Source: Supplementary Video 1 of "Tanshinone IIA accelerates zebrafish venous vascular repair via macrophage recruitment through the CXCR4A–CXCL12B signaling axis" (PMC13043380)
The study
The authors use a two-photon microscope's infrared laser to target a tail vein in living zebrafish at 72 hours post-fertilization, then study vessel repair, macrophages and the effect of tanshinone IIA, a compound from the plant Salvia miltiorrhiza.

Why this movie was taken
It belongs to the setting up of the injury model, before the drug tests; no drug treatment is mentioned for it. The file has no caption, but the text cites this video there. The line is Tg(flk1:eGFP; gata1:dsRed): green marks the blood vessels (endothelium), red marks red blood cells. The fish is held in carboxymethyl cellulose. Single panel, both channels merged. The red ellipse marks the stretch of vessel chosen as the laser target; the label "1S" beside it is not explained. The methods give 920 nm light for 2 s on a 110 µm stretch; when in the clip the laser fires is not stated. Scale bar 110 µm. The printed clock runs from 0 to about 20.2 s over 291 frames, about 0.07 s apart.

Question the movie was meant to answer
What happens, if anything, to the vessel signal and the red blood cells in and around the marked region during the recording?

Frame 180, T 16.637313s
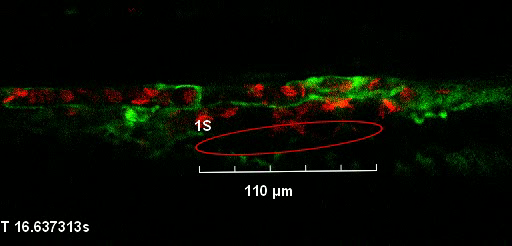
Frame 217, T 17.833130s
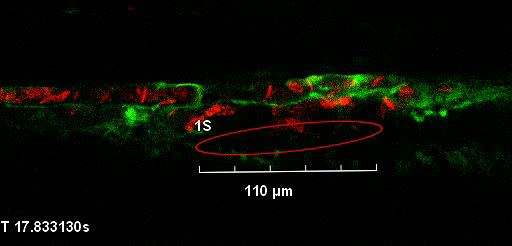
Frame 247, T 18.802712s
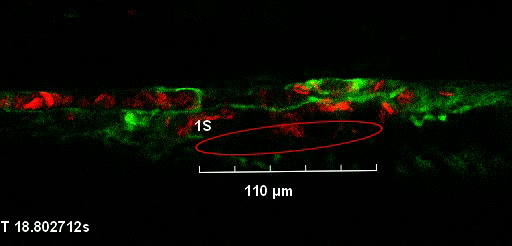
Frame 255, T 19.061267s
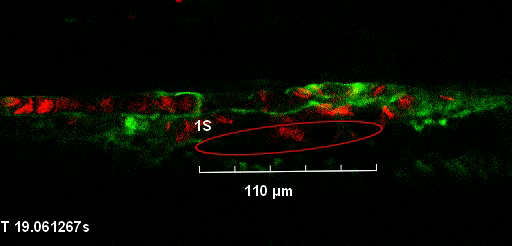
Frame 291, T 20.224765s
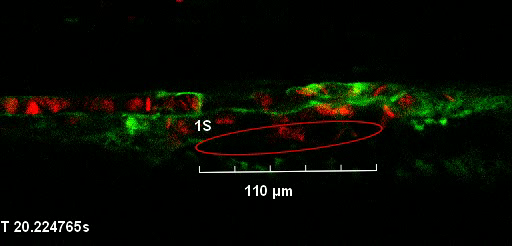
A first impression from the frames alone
A lead arterial red cell seems to ratchet forward with partial recoil on each heartbeat. Seen: an oval red cell, apparently the same one, creeps toward and into the mouth bounded by eGFP, covering about 19 µm in 4.6 s by eye (near 4 µm/s). Between contact-sheet frames it appears to go forward near frames 199, 216 and 233 and slip back by 1-3 µm near frames 208 and 224. These forward positions are about 0.55 s apart, the heartbeat period. Inference: this fits a compliant, nearly closed channel that fills in systole and recoils in diastole. The notes describe compaction but not recoil. The net creep is similar to the residual venous drift of 2-5 µm/s, so a trickle of through-flow may remain.

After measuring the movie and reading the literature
Slowed arterial blood rocks with each heartbeat
In one zebrafish larva whose tail vein has lost its vessel signal at the laser target, red cells in the nearby tail artery edge forward with each heartbeat and slip partly back, in all six beats measured; whether the vessel ahead is closed is not settled.

Red cells in the tail artery of this larva rock with the heartbeat after the vessel signal in the marked vein is gone. The first reader's cell is one cell throughout frames 149-291. Relative to the endothelial mouth it gains 18.9 µm and slips back 0.65-1.94 µm in 6 of 6 beat intervals; the edge-on cell ahead does the same. The rhythm is 1.80 Hz, that of upstream arterial flow. Endothelium in nine windows moves only 0.02-0.06 µm at that rate, against 1.1-1.2 µm for red cells nearby. A 12-frame rhythm in the file is encoding and does not match. The observation is secure for one fish.

The cause is not tested. There is no pressure reading, laser mark, sham or second fish, and a compliant wall was looked for and not found. What is seen is a great slowing: 70-108 µm/s at six windows before the clock gap, with almost no backward steps, against about 4 µm/s near the mouth afterwards. A pulse that pushes a slow column forward and partly returns fits high outflow resistance with elastic storage somewhere.

One result went against my first version. I had argued that creep and pulse die out by x 405, as in a closed end. A cell beyond, at x 440, still creeps at 1.26 µm/s and recoils in 6 of 6 intervals, about one frame later than the lead cell. The x 405 cell is nearly still and probably stuck or in another channel. So the column is slow but not shown to be closed, and the first reader's trickle of through-flow stays possible. I also withdraw the rise in backward time: noise alone gives 8-23%, and tailward of x 300 many steps were already backward before the gap.

Just upstream, two arterial cells turn headward and pass a gap in the green wall into the venous space (frames 198-206, 224-230), with one fainter event. Two clear events among six recoils cannot show that this route drives the recoil, and one plane cannot tell a connection from an overlap.

The paper cites the video only for loss of eGFP, and the five figures opened plot no flow. Bidirectional flow in hindered zebrafish vessels is known. What remains is a well-measured per-beat recoil in one artery, an expected kind of motion. A volumetric movie of several fish, with the laser pulse marked and a sham, would decide between closed end, leak and side route.

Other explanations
(1) Diastolic backflow into a side route just upstream, about 25%, may act together with the best explanation. Two clear events (frames 198-206, 224-230): arterial cells turn headward and pass a gap in the green wall near x 228 to join venous cells; one fainter event near 183-192. None seen headward on that path in frames 1-50. That is 2 clear events against 6 recoils, so at most a third of recoils have a clear one. Natural branch, laser hole and overlap in projection are not separated. (2) A weak or slowed circulation after the injury, without local blockage, about 12%: heart not imaged; upstream flow remains mostly forward (mean 14.8 µm/s, 13% of frames below -2 µm/s), which is also slow. (3) Tissue or stage motion about 1%: green windows 0.02-0.06 µm at 1.8 Hz. (4) File encoding about 1%: 2.58 Hz, not 1.8 Hz. (5) Cell swap about 1%: continuous in checks.

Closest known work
Nearest opened: PMC3419171 (keyword passage). Same: slow, variable, bidirectional flow in hindered zebrafish vessel segments. Differs: brain, before developmental pruning, no injury, no per-beat cell tracks in the passage. What is left as new: 6-of-6 beat-by-beat recoil in the tail artery after venous target loss, in one fish. Others opened by keyword only: PMC7826895, laser venous occlusion in larvae, time to occlusion about 27-29 s and clumped erythrocytes, no arterial rocking in passages; PMC8971683, tail amputation at 3 dpf with rerouted flow, no recoil in passages; PMC10721208, model of pulsatile trunk flow, no blocked artery in passages; PMC5747476, red cell occlusion with pulsatile effects neglected; PMC8977097, no match. Not opened: PMC8795216 (abstract), flow in both directions beyond an occluded human artery.

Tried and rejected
My earlier claim that creep and pulse fade to nothing by x 405: overturned by a cell at x 440 that moves and recoils. I had set aside window x430-470 of a check although its 1.78 Hz motion was real. Distal gradient as proof of a closed end: withdrawn; order is not smooth (frames 51-143: 4.7 µm/s at x 320-348, then 8.4 at x 345-373), and fixed windows on the bright static mass give about zero while tracked features give 1.6-1.9 µm/s. Rise in backward time from 10% to 39%: withdrawn as evidence; static green windows give 8-23% by noise, fast net flow hides reversals, and the focal plane changed. Distal reversal before the gap: windows at x 300-440 already had 24-47% backward steps at little net speed, so tailward of x 300 a before-after contrast in reversal cannot be claimed. Wall pulsation: none found. 12-frame rhythm: encoding. Vein clot track as control: noisy, jump near frame 215. First registration: software error. Back-tracking before frame 147 jumped between cells. A check's negative-frame fraction used wrong units.

